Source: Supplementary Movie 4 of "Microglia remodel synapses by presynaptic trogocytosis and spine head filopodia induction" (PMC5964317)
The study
The authors ask how microglia, the brain's resident immune cells, interact with synapses in the developing mouse hippocampus. They use fixed tissue, 3D electron microscopy and live light sheet imaging of organotypic hippocampal slices (cut at postnatal day 4, imaged after 10-19 days in culture).

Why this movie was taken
It is part of checking the live-imaging method, before synapses are examined. Microglia carry Cx3cr1::CreER; RC::LSL-tdTomato, so after hydroxytamoxifen treatment they express cytoplasmic tdTomato (red), which fills the cell body and processes. No other marker is visible in the first and last frames. Single panel, no printed clock or scale bar. For the light sheet imaging in general, cells were chosen in CA1 stratum radiatum, 2-30 µm below the slice surface, and filmed for 2-3 h at 35 °C. The file has 121 frames; the exact interval for this movie is not stated (two-colour sessions used 45-60 s per frame; motility was scored over 1 min intervals).

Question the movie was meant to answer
How do microglia and their processes behave in the cultured slice under light sheet imaging, and does this behaviour change during the session?

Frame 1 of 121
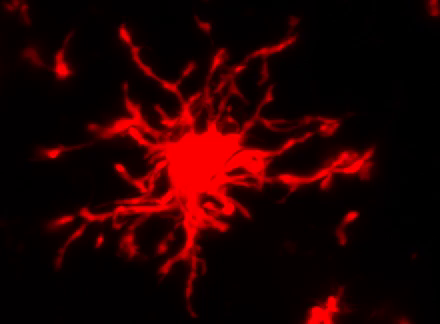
A microglion, the resident immune cell of the brain, sits in cultured hippocampus with its arbor spread through neuropil that is packed with unlabelled axons, dendrites, synapses and astrocytes, so the dark space around it is not empty. Cytoplasmic tdTomato fills the cell and reports its shape, but not its cytoskeleton, its signalling or what it touches. In intact brain, microglia keep their somata largely in place while actin-driven processes extend and retract over minutes, sampling the surroundings; ATP released by damage draws processes toward its source through P2Y12 receptors. Slicing initially activates microglia, which often round up and then re-ramify over days in culture. The movie therefore tests whether this cell surveys its territory and whether imaging itself disturbs it.

At the start the cell is ramified: many processes radiate on all sides from a thick central region, branch, and end in slender tips or bulbous, broadened endings, as on the long branched process in the close-up. It is neither amoeboid nor polarised toward one target, which argues against a strong local injury response, though shape alone cannot exclude mild activation. The saturated centre hides the soma's true outline. Isolated pieces nearby probably belong to neighbouring microglia or to branches whose connections are too thin or out of focus. Motility cannot yet be judged.

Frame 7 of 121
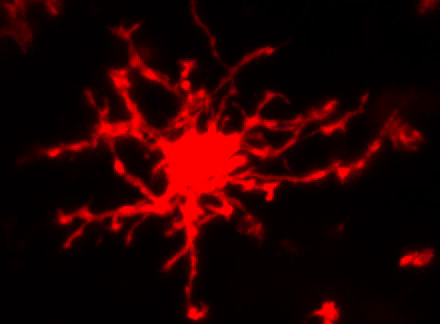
The microglion is surveying its territory: it remodels its processes while keeping its cell body in place, so the tissue it samples changes without the cell migrating. Extension and retraction run side by side. The upper-left process shortens, then grows out again with a forked tip. A process on the lower right lengthens over several frames and then withdraws. The long right-hand branch ends up reaching further, with a spread ending beyond its tip. The lowest process gains a bulbous tip early and keeps it, so some endings persist while others turn over.

Local actin assembly and disassembly probably drive this, but tdTomato shows only the resulting shape. Because the changes point in many directions, they fit ongoing surveillance better than ATP-guided convergence on damage. The outlying piece on the left now joins the arbor, supporting the idea that some fragments were parts of this cell's own branches. Other pieces shift independently, so neighbouring microglia are probably motile too. Two processes on the left now seem to meet, but this could be overlap in depth.

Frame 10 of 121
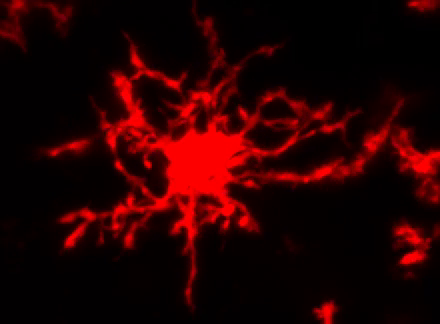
The microglion keeps surveying from a fixed cell body, and many endings last only a frame or two. On the lower right, a thin process shoots out and is largely withdrawn by the next frame, leaving a short, knobbly stub. The lowest process loses the bulb I said it keeps and now tapers, so bulbs are passing states of a tip. The forked upper-left tip also becomes a single point.

Processes change along their shafts too. The long right-hand branch broadens mid-shaft with ruffled side protrusions, then is thickest nearer its tip, which dips back and re-extends. Membrane and actin are probably being redeployed locally, though cytoplasmic tdTomato cannot show this.

The spread material beyond that tip grows and now continues out of the field, so it more likely belongs to a neighbouring microglion than to this branch. The two arbors come close, but contact is unresolved. Gains and losses remain scattered, with no convergence on a damage site.

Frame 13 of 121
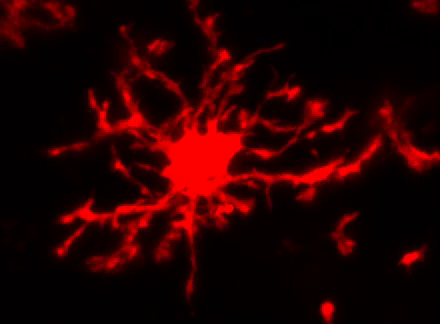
The microglion keeps redistributing its membrane among branches, and broad, ruffled endings prove as short-lived as thin tips. The thick upper-left process, already broad at the start of this interval, frays along its edges at frame 11 and then slims within one frame, while on the lower left a small isolated bulb gives way to a broad, brush-like ending. Such sheet-like spreading probably reflects branched-actin assembly that briefly enlarges the surface touching nearby neuropil, though a broad sheet turning edge-on could also look thinner.

The long right-hand branch withdraws its tip, while its mid-shaft stays thick and puts out short side protrusions. The neighbouring arbor also changes shape, and the gap between them widens, so any contact was not lasting. The two processes on the left that seemed to meet also separate, leaving one with a free tip, so they were not fused. The outlying left piece, apart again by frame 10, rejoins the arbor, strengthening the case that it belongs to this cell. A curved piece newly visible below the right branch has no traceable parent and may have entered from another depth.

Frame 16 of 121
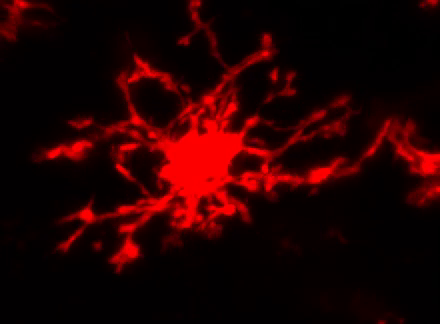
The microglion goes on surveying from a fixed cell body, and it now gives up one whole sector while building up others. The lowest process first thins and shortens slightly, then is almost entirely withdrawn in the last step, leaving short, ruffled protrusions near the soma. Slow thinning followed by abrupt collapse suggests loss of internal support, probably actin or microtubule disassembly, though a tilt out of the imaged depth is possible.

Meanwhile, a thin, hooked process on the upper right becomes a straight, thick branch with a bulbous tip, and the lower-left brush condenses into a single knobbed ending. The upper-left shaft swells for two frames before slimming, so some broad states outlast a single frame.

The long right-hand branch re-extends and closes the gap to the neighbouring arbor, so encounters there recur, with contact still unresolved. The isolated pieces at lower right fade or vanish, as expected of neighbours' motile tips. No shared target emerges.

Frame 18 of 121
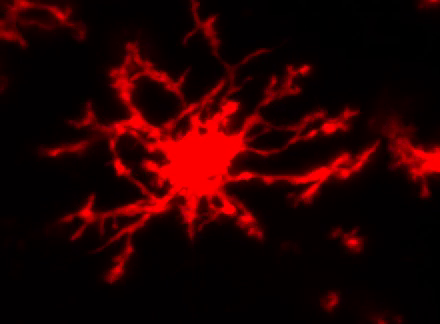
The microglion is already re-entering the sector it had just given up, so that collapse was a turn of the survey cycle, not lasting withdrawal. From the ruffled stubs below the soma, one process pushes out obliquely and is replaced a frame later by a short, pointed spike, while its neighbour on the lower right lengthens steadily.

Opposite changes run elsewhere. The upper-right branch loses its bulb and then thins to a thread, while the pieces beside it become joined to the arbor and thicken into a branched ending. The long right-hand branch turns its short side protrusions into a distinct side branch as its tip pulls back from the neighbouring arbor. New branches can therefore start along existing shafts, probably by local actin nucleation.

The neighbour at upper left extends an arm over both frames, and the lower-right pieces reappear and brighten, so nearby microglia seem to be surveying too, though depth shifts could contribute.

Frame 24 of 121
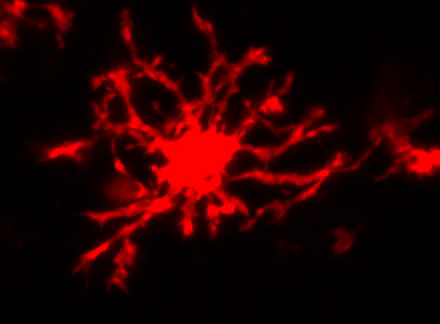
The microglion sends a long probe back into the sector below its soma and loses it again, so the same territory is sampled repeatedly. After a brief faint outgrowth, the lowest process lengthens over frames 21 and 22, gaining a beaded shaft and bulbous tip. It then thins to a thread while still reaching outward, and by the current frame only a bulbed stub remains. This second thinning before collapse fits withdrawal of cytoplasm and loss of cytoskeletal support, although movement out of depth remains possible.

At upper left, by contrast, a slender process grows and is retained, as the looped branches beneath it separate; the loop was probably overlap, not fusion. The long right-hand branch extends, shortens and re-extends its side branch, while its tip retreats and then sends a thin strand back toward the neighbouring arbor. Brief swellings appear at two places on the upper-right branches, possibly local membrane spreading or passing cytoplasm. The soma stays put and motility shows no obvious decline.

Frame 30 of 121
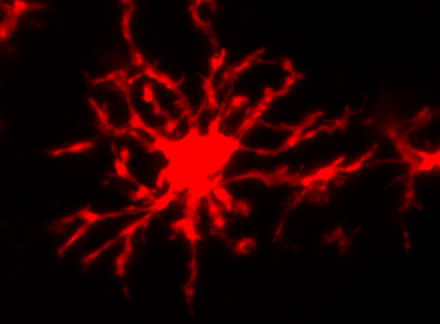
The microglion probes the sector below its soma for a third time, and this attempt shows a growth sequence. The bulbed stub first spreads into ruffled, broad endings, then a thin straight thread shoots out at frame 29; one frame later it is longer and beaded, with a thickened base. A slender, probably actin-based protrusion may lead, with cytoplasm filling in behind. Thread-like thinness can therefore mark outgrowth as well as the withdrawal I linked it to earlier.

On the lower right, a neighbouring process advances until its bulbous tip sits on a barely visible stalk, so tips can look detached while still belonging to the cell. The long right-hand branch appears to bridge to the neighbouring microglion at frames 25 and 26, pulls back over the next two, then returns; it also loses its side branch and regrows one. Reversible encounters again argue against stable attachment, though contact remains unresolved. That neighbour repeatedly remodels its own lower arm, so surveillance is not peculiar to this cell.

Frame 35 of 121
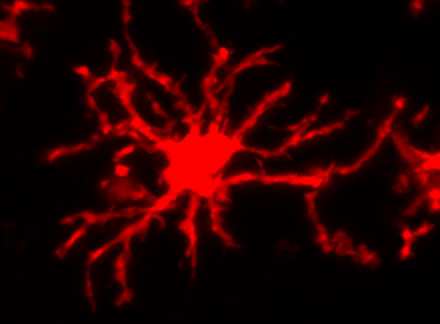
The microglion now holds its encounter with the neighbouring microglion for longer than before, then grows past it. The long right-hand branch keeps its tip at the neighbour's bent arm from about frame 31 to 34, while its shaft ruffles and smooths, and in the current frame it extends beyond the arm with a bulbous ending. In intact brain, neighbouring microglia usually keep largely separate territories. This crossing shows no obvious recoil so far, but the two processes may simply pass at different depths.

Its side branch spreads into broad, ruffled endings, bunches up, then reforms as a slender shaft meeting the ruffled lower-right piece. That piece existed separately beforehand, so this could be an encounter or a reconnected branch.

Below the soma, the probe thins to a long thread at frame 33 and then shortens, a third retreat, whereas a lower-left process grows down and stays out. The looped upper-right tips separate, so they were not fused. Surveillance continues from a fixed soma without convergence.

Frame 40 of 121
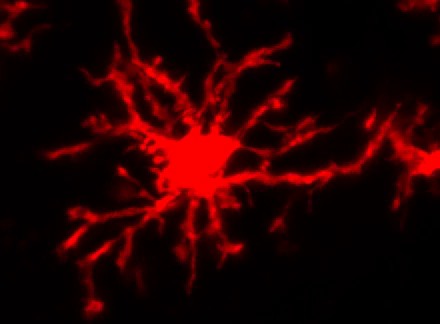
The microglion gives up one side branch and reinvests elsewhere, still from a fixed soma. The long right-hand branch pulls its side branch back to a stub within a single frame, and its adjacent shaft then swells through frames 37 to 39 before slimming, as if returning membrane and cytoplasm were briefly stored there. The ruffled lower-right piece is not drawn back with it: it bunches up, shrinks in place and is gone by frame 40. That favours a separate, probably neighbouring process over part of this side branch, though an unseen link or movement in depth remains possible.

The main branch stays across the neighbour's arm while its bulb becomes a tapered tip, so crossing again triggers no visible recoil. Below the soma, a fourth probe lengthens as a thread until about frame 39, then shortens slightly. A left-hand isolated bulb now shows a stalk to the arbor. Short, curled protrusions newly fringe the soma's left edge, possibly ruffles or cups, but uptake cannot be judged without labelled cargo.

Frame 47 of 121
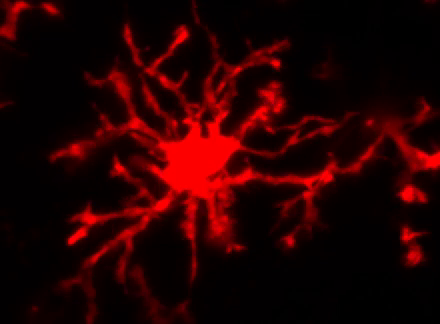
The microglion rebuilds the side branch it had just given up, so this stretch of shaft is a recurring site of outgrowth. The shaft of the long right-hand branch thickens around frames 41 and 42, a long side branch reaches down by frame 45, ruffles and shortens at 46, then becomes a small branched tree with a bulbous tip. Swelling here precedes growth, so it need not be only returning material. The main tip draws back from its crossing but remains at the neighbour's arm.

Below the soma, the fourth probe collapses to a thick stub at frame 43 and is long again by 45. Beside it, a broad, arched ending persists from about frame 42 to 46, then shrinks to a remnant as its shaft thickens, probably reclaiming membrane and cytoplasm. At upper left, a bulb-tipped branch appears within one frame.

The curled protrusions along the soma's left edge have largely gone, fitting transient ruffling; uptake remains untested. Surveillance shows no obvious decline.

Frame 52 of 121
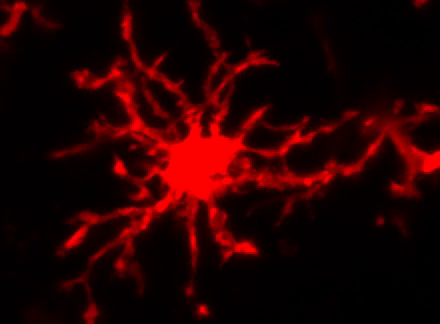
The microglion's own branches now meet and part: below the right-hand shaft, the remnant I described at frame 47 regrows into a broad ending, arches outward and appears to join the side branch at frame 49, then separates by 50. Meetings between sister processes thus look as reversible as those with the neighbour, though overlap in depth could mimic them. The side branch thins, reaches out again at 51, then shrinks to a short remnant.

By the current frame, the broad ending's shaft shows small rings with dark centres, and a similar ring lies against the soma's right edge; to the left, a process curls into a loop at frames 50 and 51, then opens. These could be ruffles folding over, macropinocytic cups or crossing branches; uptake cannot be judged.

The main branch briefly passes the neighbour's arm at 49 and 51, while the lowest probe keeps a bulbed tip on a thinning thread. The soma stays fixed, with no obvious slowing.

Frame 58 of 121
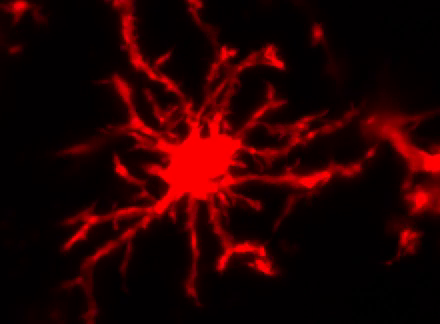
The microglion turns a simple process into a branched one: at the soma's upper right, a straight spike gains a bulky, curled ending at frame 54, which then resolves into a fork kept to frame 58. Here a broad ending precedes branching, probably as spread actin condenses into two protrusions.

Near the soma, the right-edge ring breaks up within a frame into short spikes and curls, and a faint veil briefly fills the left loop at 53 and again at 56. Such turnover fits ruffling; with no compartment seen moving inward, uptake remains unsupported.

The right-hand side branch becomes a broad tree by 55, collapses by 56, then ends as a thread. The main tip finally pulls clear of the neighbour's arm at 58, so even this prolonged encounter was reversible. By contrast, the lowest probe stays extended throughout and its detached-looking tip rejoins its shaft, showing unequal process lifetimes. The soma stays fixed, without obvious slowing.

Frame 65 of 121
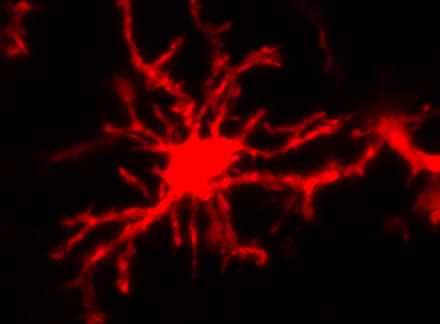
The microglion returns to the neighbour it had just left: the main right-hand branch touches its arm again from frame 59, broadens at the tip by 61, slims, and by 65 appears to bridge the two cells. The earlier departure therefore caused no lasting avoidance, though contact is still unresolved. The neighbour's bent arm is changing too: haze above its bend sharpens into bright, thick cytoplasm, as if part of that cell were coming into the imaged depth or filling with cytoplasm. Behind the tip, this cell's shaft ruffles from 63, then forms a short, bulb-ended side branch.

At the soma's upper right, the fork I described as retained swells into a curled ending at 61 and becomes a single spike by 63, so broad endings can also precede loss of branching. Below the soma, the long-lived lowest probe shortens and thins at 65 while a new process grows beside it, and a lower-left thread gains a bulb.

Gains and losses remain scattered around a fixed soma, but turnover is easing: about 37% of the arbor's visible area is gained or lost per frame, against about 45% through the first fifty frames.

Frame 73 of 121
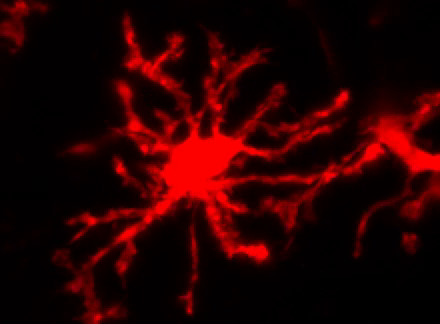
The microglion abruptly withdraws a long-standing process while refilling other sectors. The upper-left process reaches past the field through frame 72, then shortens in one step to a tip inside the field. Its remaining shaft thickens and ruffles and its side branch gains a curled ending, as if recovered membrane and cytoplasm gather locally, although a tilt out of depth could mimic part of this.

Below the soma, the lowest probe regrows and ends in a small fork, while the younger process beside it shrinks and is gone by 70, so new outgrowth need not replace older. The arched ending condenses into a smooth, slender shaft by 68, shortens, then re-expands into ruffles and a bulb by 72, probably alternating between bundled and branched actin.

The main right-hand shaft slims, and a broad side branch reforms by 73. Its tip stays at the neighbour throughout and ends swollen, the longest unbroken encounter so far. The neighbour's upper arm remains a thick, bright stump, while from 69 it sends out long curved lower arms. Surveillance continues around a fixed soma, with turnover at the same somewhat reduced level as in the preceding frames.

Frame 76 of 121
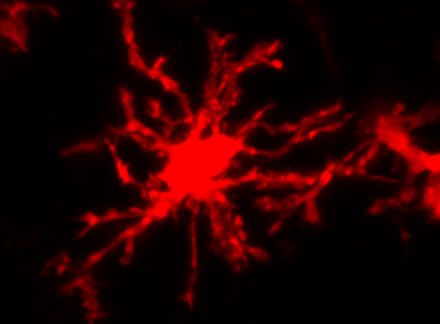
The microglion makes several reversals between single frames, so the upper-left withdrawal I described at frame 73 was only momentary: that process passes the field edge again at 74, falls short at 75 and is back out by 76. The main right-hand shaft ruffles and thickens in the same two frames and slims between them, so a small shift in depth may exaggerate both changes.

Below the soma, the bulb-ended arched process sharpens to a point, then spreads progressively into a broad, knobbly fringe, probably as branched actin replaces a compact tip. A small ring beside the soma's left edge at 74 is lost within a frame, and new curls follow at 76; this brief lifetime favours ruffling, with uptake still unsupported.

The neighbour loses most of its long curved arm in one step, then shows a shorter, broader one. Beside it, this cell's right-hand tip slims and gains a fine thread passing beneath the neighbour's thick stump. The central soma holds position, and turnover rises slightly to about 40% of the arbor's area per frame, still short of its early level.

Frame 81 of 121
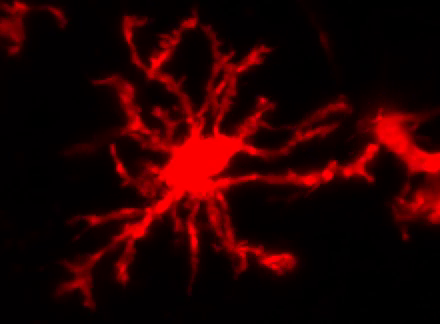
The microglion shifts its reach between sister branches: at upper left, a short side branch lengthens modestly through frame 80, then sharply by 81, just as the parent tip falls back inside the field with a hooked end. Membrane and cytoplasm may be rerouted at the fork. The new tip comes close to a neighbouring process that had first sent up a fine thread at 77; whether they touch or cross in depth is unresolved.

Below the soma, the broad fringe resolves into a directed outgrowth, advancing by 78, retreating at 79 and returning with a bulky, curled ending as its shafts slim. This suggests spread membrane is gathered toward the tip. The right-hand side branch instead drops a long probe at 78 and 79, shrinks at 80 and is nearly gone by 81.

The main right-hand branch ends as a fork, with one prong still against the neighbour and the other pointing beneath it. The neighbour's stump widens and brightens at 81. The lowest probe loses its bulb but persists. Turnover continues around a fixed soma and briefly approaches its early level around 78 and 79.

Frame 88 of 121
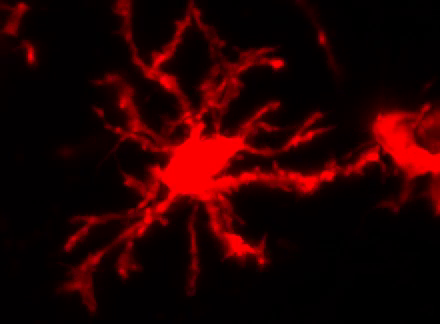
The microglion now extends both upper-left sister branches at once, which weakens the simple trade-off I suggested at frame 81. The side branch collapses to a stub at 82 and is a thin spike at 83, as the parent regrows past the field edge; it then thickens and lengthens through 85 to 87 and by 88 meets a thread from above the soma at the field edge, while the parent stays out. Each branch therefore probably has its own local cytoskeletal control, not just a share of one supply.

Below the soma, the curled outgrowth shortens to 86, regains a bulb at 87, then thickens with pointed spikes at 88; spikes on a broad base suggest actin bundles emerging from spread membrane. The lowest probe shortens at 83 but is long again by 85.

The neighbour's slender arm has become a thick, soma-like body, half as wide again as ten frames ago. Its bend stays put, which favours a body rising into the imaged depth or swelling over one crawling sideways. This cell's right-hand tip stays against it. Motility continues around the fixed central soma, with about 37% of the arbor's area turning over per frame, below the early level.

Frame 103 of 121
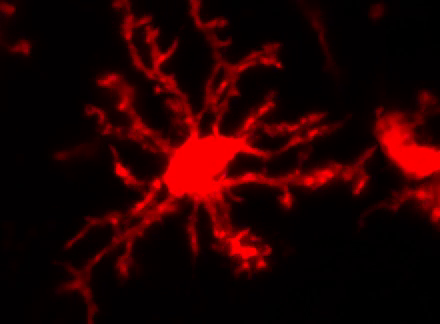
The microglion turns one fine probe into a sturdier branch while its sister withdraws. Above the soma, the thread that met the upper-left side branch at the field edge thickens by frame 98 and carries hooked side twigs by 103, probably as cytoplasm fills it and local actin starts new protrusions. The side branch has already pulled back by 91 and stays a short fork or curl, so their meeting was brief.

The main right-hand tip loosens from the neighbour after its long encounter: it narrows by 93, leaves gaps at 95 and 97, reaches back at 98, then pulls off again at 99 and 100. By 103 a fine strand points to the neighbour beside a blunt second ending. Side branches recur along its shaft.

Below the soma, the spiky outgrowth slims by 93, then opens into a broad, ruffled ending by 100, whereas the lowest probe tapers and shortens. The neighbour repeatedly reshapes its lower arm but keeps its thick body in place.

The central cell still surveys from a fixed soma, without rounding or loss of reach, which argues against overt imaging damage. It does so more slowly: about 36% of its arbor area turns over per frame, compared with about 45% early on.

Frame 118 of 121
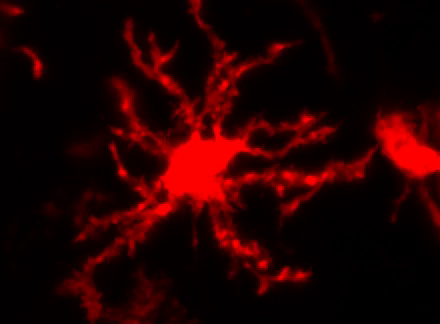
The microglion turns a broad ending into a directed, forked branch, still from a fixed soma. Below the soma, the ruffled ending condenses by frame 105, sends out a tapered tip by 108, lengthens with a bulbous tip through 113 and is forked by 118, while its mid-shaft ruffles again around 115. Spread membrane probably feeds this advance as branched actin gives way to bundled protrusions. The lowest probe lengthens at 105, then dwindles to a faint thread.

The sturdier branch I described above the soma did not last: it thins and shortens by 111, then regrows without its hooked twigs, so thickening does not guarantee stability. The upper-right branch surges outward at 108 and pulls back.

The main right-hand tip holds the neighbour's edge from 105 to 116, leaves a gap at 117 and nears it again at 118, while that neighbour replaces its curved lower arm with straighter ones. Dim, veil-like material spreads near the lower-left arm from 111, probably another microglion's process. Surveillance remains active, but turnover is now the lowest of the session, about 34% of the arbor's area per frame.

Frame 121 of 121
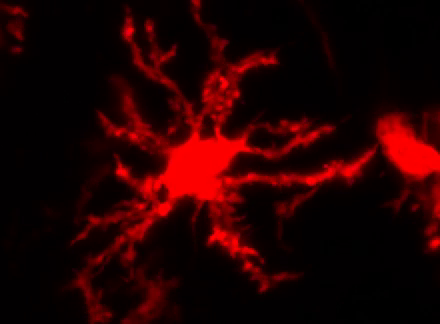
The microglion is still surveying in the last frames, with a ramified arbor around a fixed soma. The forked outgrowth below the soma loses bulk: its side arm thins from 119 while its mid-shaft puts out a comb of short spikes, probably as membrane and actin return to the shaft. Above the soma, a branch base swells into a lacy basket by 121, its small gaps fitting folded ruffles or crowded twigs. The lowest probe thickens at 119 and is slender again by 121.

The neighbour's straighter lower arms give way at 119 to broad, ruffled material that breaks up and thins by 121. This cell's main tip stays at its edge, with a slight gap at 119 and apparent touch at 120, so the encounter persists without proof of contact.

Across the session, processes turned over repeatedly without lasting convergence or rounding, and the arbor kept its overall reach. The pace was not constant: the share of arbor area replaced per frame fell by about a quarter, mostly after frame 55. Surveillance therefore continues but slows in this cell; whether from light exposure, settling of the tissue or a change in depth, this movie alone cannot say.

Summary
This microglion surveys neuropil by continually rebuilding its processes around an almost stationary soma. Actin probably drives the extension, ruffling and collapse, but cytoplasmic tdTomato reports only shape. Several main branches, including the long right-hand one, remain recognisable from frame 1 to 121, while their tips and side branches turn over, often within single frames.

The lowest process collapsed at frame 16, was long again by 22, was a stub at 24 and regrew by 30. It later persisted for long stretches before shortening to a thin remnant. Beside it, a broad, fringed ending at 76 became a forked branch by 118. The right-hand branch repeatedly lost and rebuilt side branches. It met the neighbouring microglion around 31-35, crossed its arm, left at 58, returned within a few frames and stayed beside it until about 94; contact is unresolved.

The neighbour was absent from the right edge at frame 1. A slender bent arm appeared by 8-12, and between about 58 and 90 it became a thick, soma-like body, then changed little. At 45-60 s per frame, the movie would last about 90-120 min, but its interval is unstated.

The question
The movie clearly shows that a ramified microglion in the slice keeps surveying: processes extend and retract in many directions, without lasting convergence on a damage site (frames 7-24, 47-58, 76-88). The central cell neither rounded up nor migrated, and its arbor kept its area and reach, so there is no overt injury response.

The behaviour did change in pace. The arbor area gained or lost per frame, as a share of all area occupied in the two frames, was about 45% through frame 50, about 37% at 61-70 and about 34% at 101-121. The typical change in outward reach per frame roughly halved. Blurring or rescaling the images does not explain this; a slow change in depth or in branch form could contribute. The authors' figure caption, for four cells, reports no significant effect of time on the number of extension and retraction events (p = 0.81) or on their speed (p = 0.06). One cell's area turnover is a different measure, so this decline need not be general. Tracking tips in 3D, with a sparsely illuminated control, would separate light exposure from settling of the tissue.

Its form changed too: compared with frame 1, some branches at 76 and 121 look more ruffled or lacy. Mild activation or altered focus could explain this.

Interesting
The neighbour's thick body fills in where its arm's bend already lay, after a haze there had brightened. That favours a body rising into the imaged depth, or swelling, over one crawling sideways from beyond the field. I am confident of the change, less so of its cause. Wider 3D imaging with a nuclear label would tell.

The right-hand tip repeatedly reaches the neighbour and withdraws (31-35, 58-61, 95-101, 117-120). Recurrent meetings could help set territorial borders. The recurrence is clear; contact and signalling are uncertain. Two-colour labelling of the cells would resolve contact, and ablating the neighbour would test whether the branch then extends further.

Rings, curls and lacy endings appear near the soma and on branches (52, 74-76, and the lacy upper branch at 121). They could be ruffles, macropinocytic cups or overlapping twigs. I have low confidence in uptake, because no compartment was seen moving inward. Membrane and F-actin reporters with fluorescent dextran, followed by correlative electron microscopy, would distinguish these.

